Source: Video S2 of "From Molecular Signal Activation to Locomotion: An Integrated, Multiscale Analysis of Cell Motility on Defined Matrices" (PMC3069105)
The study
The authors build a mathematical model of how a cell migrates on surfaces of different stiffness and adhesive ligand density, and compare its predictions with time-lapse films of U373-MG human glioma cells on polyacrylamide gels coated with fibronectin.

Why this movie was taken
It is an example of a cell on the soft gel (Young's modulus 0.8 kPa); a companion movie shows a cell on a stiff gel (119 kPa). Cells migrate randomly, with no drug or genetic treatment described. Imaging is 20X phase contrast, with no fluorescent marker, so grey levels are not a reporter of any molecule. It is a single panel. The printed words "Front" and "Rear" mark the leading and trailing sides of the cell followed; parts of other cells are visible at the image edges. Frames are 2 min apart, and the printed clock runs from 0 to 28 min. No scale bar is visible in the frames supplied.

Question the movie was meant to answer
How do the shape and position of the cell's front and rear change over time on a soft gel, and on what timescale?

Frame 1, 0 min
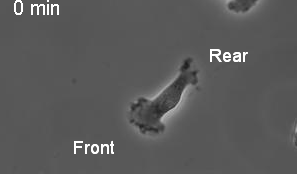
A U373-MG glioma cell crawls by coupling three machines: actin polymerising against the front membrane, integrins that grip fibronectin through adhesions, and myosin II, which pulls on those adhesions and hauls the rear in. On a 0.8 kPa gel the substrate yields under that pull. In other work, U373-MG cells spread poorly on compliant collagen-coated gels (PMC2793025), and motor-clutch models have tension build slowly on a soft substrate. The movie asks how softness shows up in the front and rear: whether they advance steadily or in steps, together or out of phase, and over how many minutes.

At the start the cell is already polarised. Its front spreads into a fan wider than the body, with a scalloped, phase-dense rim that probably marks ruffles, where membrane lifts and folds because protrusion is not firmly anchored. The body behind has smooth, halo-edged, non-protruding sides: one runs nearly straight from fan to tail, while the other bows outward over the thick cell body and is notched where it meets the fan and the rear. That fits a contractile cortex strung between two adherent ends around a bulky cell centre. The rear is not a single tapered tail but splits into two short, dense prongs, probably separate attachments still holding the gel. Adhesions and forces are invisible in phase contrast, and one frame cannot show whether either end is moving.

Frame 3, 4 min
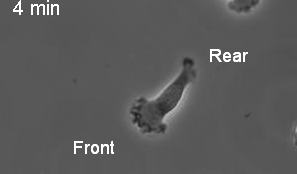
The cell is remodelling both ends without yet moving: protrusive activity turns over at the front, but over 4 min the front's outer limit gains no ground and the rear tip holds its place. Along the fan, the dense folds rearrange from one 2-min frame to the next, and the gap at the leading edge fills with a nearly continuous ruffled rim. Actin is therefore probably still polymerising, with new membrane folding back or being carried rearward as fast as it forms, perhaps because nascent adhesions on this soft gel grip too weakly to turn polymerisation into advance.

At the rear, the side prong loses its dense edge and shrinks to a pale stub, while the terminal prong rounds into a compact knob. Partial release of the side attachment would explain this, though lost ruffles or a shift out of focus could also pale it. The prongs' rapid changes suggest that they were partly ruffling, not simply passive anchors as I first proposed.

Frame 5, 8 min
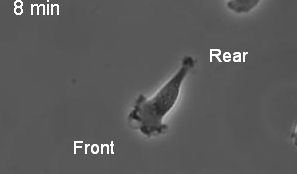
The cell is consolidating its rear into a single tail while the tip stays put. The side stub is almost gone by 6 min, and by 8 min the trunk has drawn down to a narrow stalk ending in the dense knob. The knob stays sharp as the stub disappears, which weakens the focus explanation and favours withdrawal of the side attachment. Cortical myosin tension is probably narrowing the stalk, while the remaining tip adhesions carry the load. The body is being reshaped before the rear is hauled in.

At the front, the nearly continuous ruffled rim breaks up by 8 min into two dense clusters flanking a paler sector. That sector could be thin, flatter membrane between ruffles or a place where ruffling has collapsed. Ruffling thus reorganises within about 2 min. The outer limit gains at most a sliver, barely more than a ruffle's width, so any net advance is much slower than this turnover.

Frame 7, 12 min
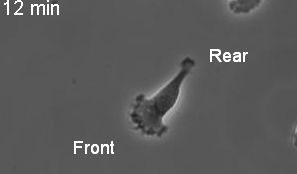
The cell is still cycling its protrusive machinery at both ends without translocating: by 12 min, neither the front's outer limit nor the rear tip has moved beyond frame-to-frame variation. The paler sector was a brief, local gap in ruffling. By 10 min a dense fold crosses it, partly set back from a thin toothed edge, and by 12 min smaller ruffles line the whole arc. A fold behind the edge fits membrane lifting and being carried rearward by actin flow, though 2-min sampling cannot track a single ruffle.

The rear also remodels. The terminal knob broadens into a small cap with a dense rim and paler centre, probably a miniature ruffling lamella. Beside it, a small side projection darkens at 10 min and is gone at 12, so my account of steady withdrawal of a side attachment was too simple; some of that change was transient ruffling. The stalk remains narrow and the body keeps its length, consistent with tension balanced by adhesion at both ends.

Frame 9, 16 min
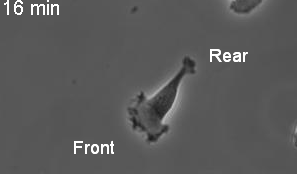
The front now makes its first clear, though local, gain: the lobe farthest from the rear pushes out by roughly a ruffle's width or more and keeps that ground, while the rear tip holds, so the cell lengthens slightly. By 14 min the rim has sharpened into points with concave edges between them, and the new lobe begins as one of these. By 16 min its tip is denser and broader. Actin probably pushes out at a few sites, where new adhesions may hold the points while membrane tension bows the edge between them inward. The rest of the arc gains little, so the fan becomes more angular.

Behind the rim, the lamella looks smoother and more even, consistent with flatter spreading there. At the rear, a side projection reappears at 14 min and merges into a larger, lobed cap by 16, supporting recurrent ruffling. The stalk thins further without the tip retracting: protrusion is running ahead of rear release, probably by stretching the cell.

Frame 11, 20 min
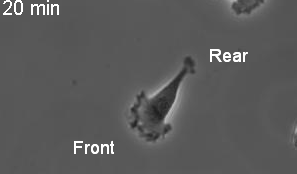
The cell pauses after its local gain. The lobe farthest from the rear keeps its ground but goes no farther, and the rear tip stays put, so this is a hold rather than the start of steady advance. Protrusion is redistributed around the fan instead: the pointed rim of 16 min becomes a rounder arc of many small ruffles by 20 min, and the near-straight edge beside the lobe breaks up, leaving a separate flank knob slightly farther out. The angular shape was therefore transient. Only the lobe that grew from one of the points has kept its gain, so that site may be anchored while the other points probably were not. Actin is probably still polymerising, with much of the new membrane folding back.

The dense material at the body–lamella junction reaches slightly farther into the fan, perhaps because cytoplasm is being drawn forward, though a focus change could look similar. At the rear, the cap becomes somewhat narrower but keeps its side projection. With the stalk still narrow, the tip adhesions probably continue to resist contraction.

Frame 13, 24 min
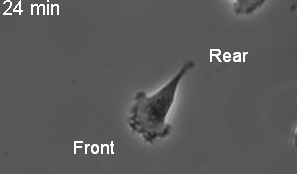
The cell is stripping down its rear while its front holds. The terminal cap loses its side projection by 22 min, and by 24 min it has collapsed into a small, paler knob almost continuous with the stalk. Its outer limit draws in by only a fraction of the former cap's width. This could be early release of tip adhesions under myosin tension, but loss of the cap's ruffling would look much the same, so it is not yet clear retraction.

The stalk's narrow part lengthens toward the body, and the dense cell contents lie slightly nearer the fan. This supports cytoplasm being drawn forward before the tip lets go.

At the front, the ruffled rim splits into separate clusters at 22 min, then rejoins into a nearly continuous toothed arc by 24, taking in the flank knob. On the opposite flank, a rounded lobe forms and compacts. The outer limit barely moves, so protrusive turnover within 2 min still outpaces any net advance.

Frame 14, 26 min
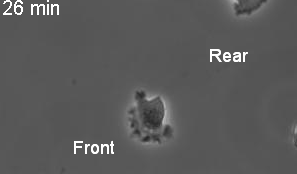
The cell lets go at the rear and recoils: within one 2-min interval, the knob and the whole stalk collapse into the body, and the cell shortens to roughly half its length. After 24 min of near-stasis, this asymmetry fits a threshold process. Tip adhesions probably held until they failed, then elastic tension and myosin contraction pulled the tail in, though 2-min sampling cannot separate a snap from a fast pull. No obvious fragment stays at the old tip, favouring detachment over tearing, although fine retraction fibres could escape detection. The cap's shrinkage at 24 min now looks more like early weakening of the rear.

The front is not dragged backward, so its adhesions probably held while the tail recoiled toward them. The leading lobe keeps its place, and the recessed stretch of rim beside it, facing straight along the cell's axis, fills outward by about a ruffle's width, a gain of only some 3% of the cell's former length beside a rear displacement of more than half. The body rounds up close behind the fan, so the cell's mass shifts forward almost entirely by rear release. The rim breaks into separate ruffles with paler gaps, while both flank lobes persist and thicken, perhaps partly from membrane and cytoplasm freed by the tail.

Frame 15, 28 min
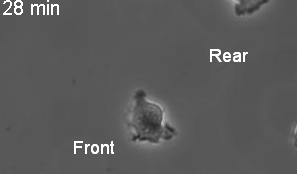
The front now advances while the recoil dies away, so for the first time both ends move forward in the same interval. The front corner lying on the cell's long axis pushes out by about 6% of the cell's former length, the largest frame-to-frame gain of the movie, and the rear draws in by a similar small amount, far less than in the previous 2 min. Most of the stored tension was probably spent in the release. In neutrophils, membrane tension limits actin assembly (PMC4900667), so a fall in tension could have favoured this protrusion, but tension is not visible here and the timing alone does not prove it.

The pointed rear corner rounds into a smooth arc between the two flank lobes, as expected of a contractile cortex no longer pulled by a tail. Cell contents spread into the fan, filling much of the gap behind the rim. Protrusion is being redistributed within the front: on the half beyond the advancing corner, ruffles fade to a faint edge that could be thin lamella or partial withdrawal, while on the half that carried the leading lobe they fuse into a dense band ending at that corner. The flank lobe next to this band splits into two prongs and extends slightly; the other flank lobe persists. The bias could begin a turn, but one interval cannot show it.

Overall, ruffles turn over within 2 min, the front gains little until the tail lets go, and the rear holds for at least 24 min before releasing within 2. One release cannot give a cycle period.

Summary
The glioma cell crawls by coupling actin-driven protrusion, integrin grip on fibronectin and myosin contraction; this movie shows only the resulting changes in shape. From 0 to 24 min the cell's length changes by only a few per cent. Its fan-shaped front ruffles continually, rearranging within each 2-min interval, but gains ground only locally, mainly at one lobe between 12 and 16 min. Most new membrane probably folds back rather than becoming anchored.

Meanwhile the rear remodels in place. Two prongs become a single tail by 8 min, the stalk thins, a ruffling cap enlarges by 16 min and shrinks by 24 min, and dense cell contents shift slightly toward the fan. Between 24 and 26 min the tail collapses into the body and the cell shortens to roughly half its length. The front then advances: about 3% of the cell's former length by 26 min and a further 6% by 28 min, at the corner on the cell's long axis. By 28 min recoil has nearly stopped, the rear is a smooth arc, and ruffling is concentrated on one half of the front and at the flanks.

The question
Partly answered. Front and rear change on different timescales. The front changes shape within 2 min, but its limit along the cell's axis gains only about 4% of cell length in 24 min, then about twice that in the 4 min spanning and following rear release. The rear also changes shape within minutes, yet its tip stays almost fixed through 24 min, then moves by more than half the cell's length by 26 min, with little further movement by 28 min. The cell's centre therefore moves forward mainly by rear release, with a smaller front advance following it.

The companion cell on the 119 kPa gel also holds its rear, here for at least 8 min, narrows its tail, then collapses it within one 2-min interval, shortening by over a third. Abrupt release is therefore not special to the soft gel. The clearer contrast is at the front: the stiff-gel cell has a broader fan with a thin, continuous ruffled rim, advances and lengthens by about 17% in the 8 min before release, and keeps advancing afterward. With one cell and one release on each gel, these films give minimum holds but no cycle period, cannot time retraction more finely than 2 min, and cannot show that stiffness causes the difference.

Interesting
1. The front's largest step comes with and after tail release, not before it. Lower membrane tension, or membrane and cytoplasm freed from the tail, may permit protrusion; in neutrophils membrane tension limits actin assembly (PMC4900667). I am confident of the order in this cell, not the cause, since only two frames follow release. The flank lobes also spread apart, but by about a quarter before release and a further sixth after it, so release cannot explain all the widening. Longer films, or laser cutting of the tail with a tension probe, would test it.

2. The tail cap ruffles, enlarges, then shrinks before release. Rear protrusion may renew the tip's adhesions, so that its loss permits detachment. The stiff-gel cell's rear also carries a ruffled rim, which is reduced by the last frame before collapse. I am confident of the order in these two cells; causation is a guess. Imaging F-actin and paxillin with traction forces over many releases, and inhibiting Rac locally at the tail, would test it.

3. Dense cell contents move toward the fan before release, by only about 3–6% of cell length, while the body also becomes phase-denser. Contraction may push cytoplasm forward while the tip still holds. I am only moderately sure, since focus, thickness or phase-contrast shading could contribute. Nuclear and volume markers, with and without blebbistatin, would test it.

